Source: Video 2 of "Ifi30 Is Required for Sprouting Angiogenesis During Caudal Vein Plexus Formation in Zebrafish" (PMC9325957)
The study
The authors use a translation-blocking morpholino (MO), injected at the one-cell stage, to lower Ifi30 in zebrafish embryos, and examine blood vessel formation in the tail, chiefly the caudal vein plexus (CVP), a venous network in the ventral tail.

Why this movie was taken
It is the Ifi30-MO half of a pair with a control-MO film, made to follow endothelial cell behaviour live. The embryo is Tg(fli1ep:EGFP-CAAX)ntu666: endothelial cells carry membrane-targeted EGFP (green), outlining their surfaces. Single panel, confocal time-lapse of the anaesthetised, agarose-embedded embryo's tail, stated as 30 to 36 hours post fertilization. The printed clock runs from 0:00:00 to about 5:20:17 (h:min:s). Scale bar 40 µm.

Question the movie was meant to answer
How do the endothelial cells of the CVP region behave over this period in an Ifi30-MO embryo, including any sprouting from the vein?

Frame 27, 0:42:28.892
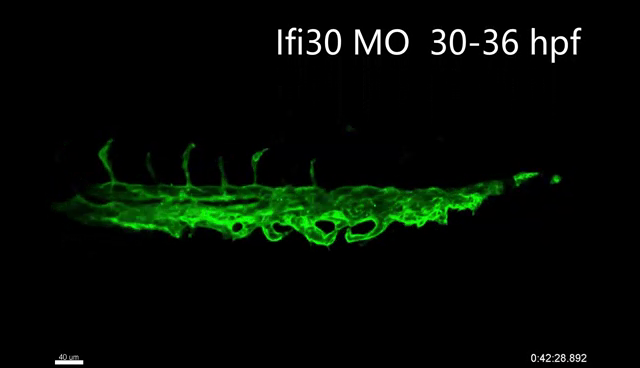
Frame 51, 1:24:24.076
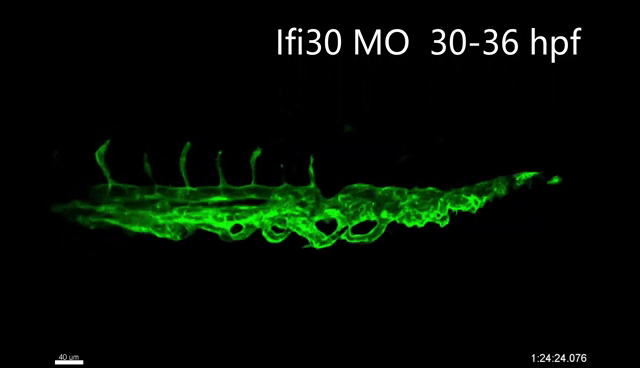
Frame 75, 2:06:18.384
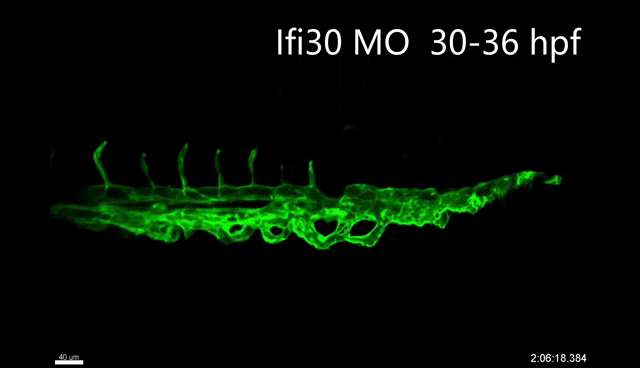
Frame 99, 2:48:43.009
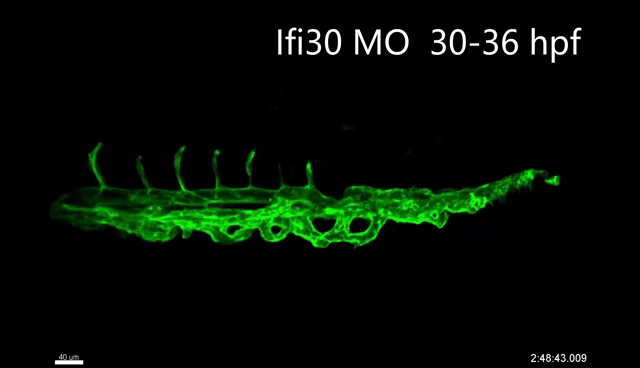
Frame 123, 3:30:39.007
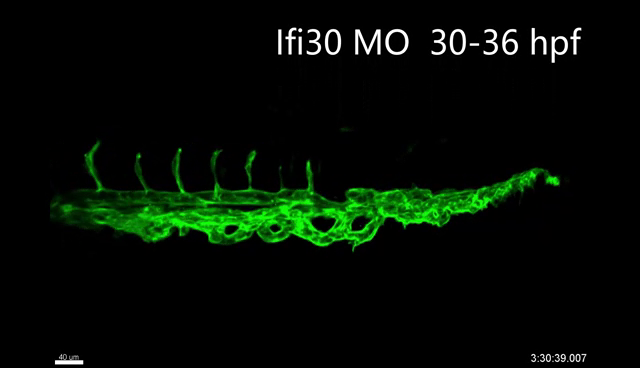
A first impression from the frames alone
The aorta seems to turn down into the venous bed at the dip, leaving a separate unsplit cord tailward. Seen: trunkward of the dip a dim aortic band lies above a dark slit and the vein. At the dip the roof slopes down toward the large openings. Beyond it the endothelium rises again as a compact block whose shoulder becomes squarer late, with no clear two-vessel layout. Established: the caudal aorta and vein normally connect near the tail end of the circulation loop. Inference: the aorta-to-vein turn may sit at the dip, too far trunkward for the length of endothelium, leaving the tailward cord outside the flow path. That could help explain why the cord makes spikes but no large loops. This is a specific arrangement beyond an oddly shaped roof. Tilt of the tail or a blocked view could produce the same outline.

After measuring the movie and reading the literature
Dip forms above the tail's forming vessels
In the one filmed zebrafish embryo with lowered Ifi30, the level upper edge of the tail's vessel mass sinks at one spot within about an hour and a half, which could mean that the main artery joins the vein there, but my brightness test for an artery channel at that spot did not find one and no blood flow was filmed.

What could not be shown comes first. The film has no marker for blood, so where flow turns is untested. A path test for a continuous lumen failed on the control. A channel test that works on most of the control aorta found no channel on the slope at the dip (trough/wall 0.84-0.94) and did find one in the front of the tailward block (0.53-0.61), almost as deep as in the morphant's own trunkward aorta (0.50-0.54). Both results weigh against the first reader's picture, although a sloping channel could be blurred by the averaging.

What is seen, in 1 of 1 morphant film, is a dip that forms. The upper edge of the tail endothelium is level at first, then sinks between the last trunkward sprout and the tailward mass to about 12 px by frame 54 (1 h 24 min), some 16-19 µm, and stays. The tissue there thins from 81 to 54 µm. The nearest sprout and the tail end hardly move, so tilt is unlikely. The tailward edge rounds up and becomes a square shoulder. Sprouts are missing over about 155 µm until one appears late on the block. In the 1 control film an initial 3-px unevenness smooths out and the aorta runs straight to the tail tip.

The far cord (x400-440) shows little channel throughout (0.78-0.79), which fits an undivided cord. But the control also became less clear at that position (0.47 to 0.57), and my earlier statement that the block loses clarity was partly a measuring error caused by ventral openings. I withdraw it.

I keep, at 40%, a local interruption or drop of the aortic layer onto the venous bed, with the far cord undivided. Developmental delay (30%) and narrowing with a still-continuous aorta (25%) remain serious rivals. An early turn of blood flow is about 20%. That missing flow explains spikes without loops is untested, as is any causal role for Ifi30.

The paper does not report the dip. None of 8 morphant panels at 30-48 hpf shows one, which points to a single-embryo feature. Supplementary Figure S2, the printed time-lapse, could not be opened.

The layout proposed is already known: in atxb mutants the caudal aorta is continuous with the plexus posteriorly and blood cells turn back early. Only the filmed formation of the dip would be new. Blood-cell or dye imaging with an arterial marker in several morphants would decide it.

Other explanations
1. Delay, with the tail end younger and not yet split (30%). For: short sprouts; the control tail at x378-400 clears over the same hours (0.53 to 0.32); a late sprout forms on the block. Against: delay alone does not make a level roof sink 16-19 µm at one spot. The authors state the vascular defect is not developmental delay.
2. Local narrowing or retraction with the aorta still continuous through the bridge (25%). For: the bridge remains 54 µm thick and the block front has an aorta-like trough (0.53-0.61 against 0.50-0.54 in the trunkward aorta). Against: no band seen crossing into the block by eye and no trough on the slope, though neither excludes a thin or tilted lumen.
3. Tilt, drift, hidden view or display artefact (5%). Against: fixed landmarks on both sides, persistence through the film, about 1% saturated pixels. One projected view means an obscured part of the aorta is not fully excluded.

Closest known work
PMC8564058 (passages read), nearest: in atxb mutants at 36 hpf the caudal aorta is lumenised and separate anteriorly but continuous with the plexus in posterior somites, and many blood cells return to the vein without reaching the tail. Same: the layout and early return proposed here. Differs: gene; flow and cross-sections shown there; no roof dip in the passages read. Left as new: only the filmed formation of a local dip in one Ifi30 morphant; the vessel layout is unproven here.
PMC2944161 (passages read): mtmr8 morphants with interrupted trunk aorta, narrow tail plexus, reduced circulation. Differs: trunk site, no film of a break forming.
PMC5607254 (passages read): mouse embryos without flow have aorta-cardinal vein fusions. Differs: species, site, cause.
PMC11441982 (passages read): akt mutants with poor artery-vein segregation and small aortic lumen. Differs: no local tail turn.
PMC8863375 (passages read): delayed midline angioblasts and small aorta after retinoic-acid loss. Differs: no local tail break in the passages read.

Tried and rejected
Minimax dim-path test: failed its positive control, discarded. Chord-based notch measure: false notches at sprout bases, replaced. Band ratio used in my first draft: contaminated by ventral openings; its 'declining clarity' claim is withdrawn. Slit-extent measure: confused by openings, end jumped between 263 and 329. Early shoulder positions before an edge existed (331-352) not used. Supplementary Figure S2 image could not be opened. Seven searches (36 include all that were run) found no Ifi30 aortic phenotype.

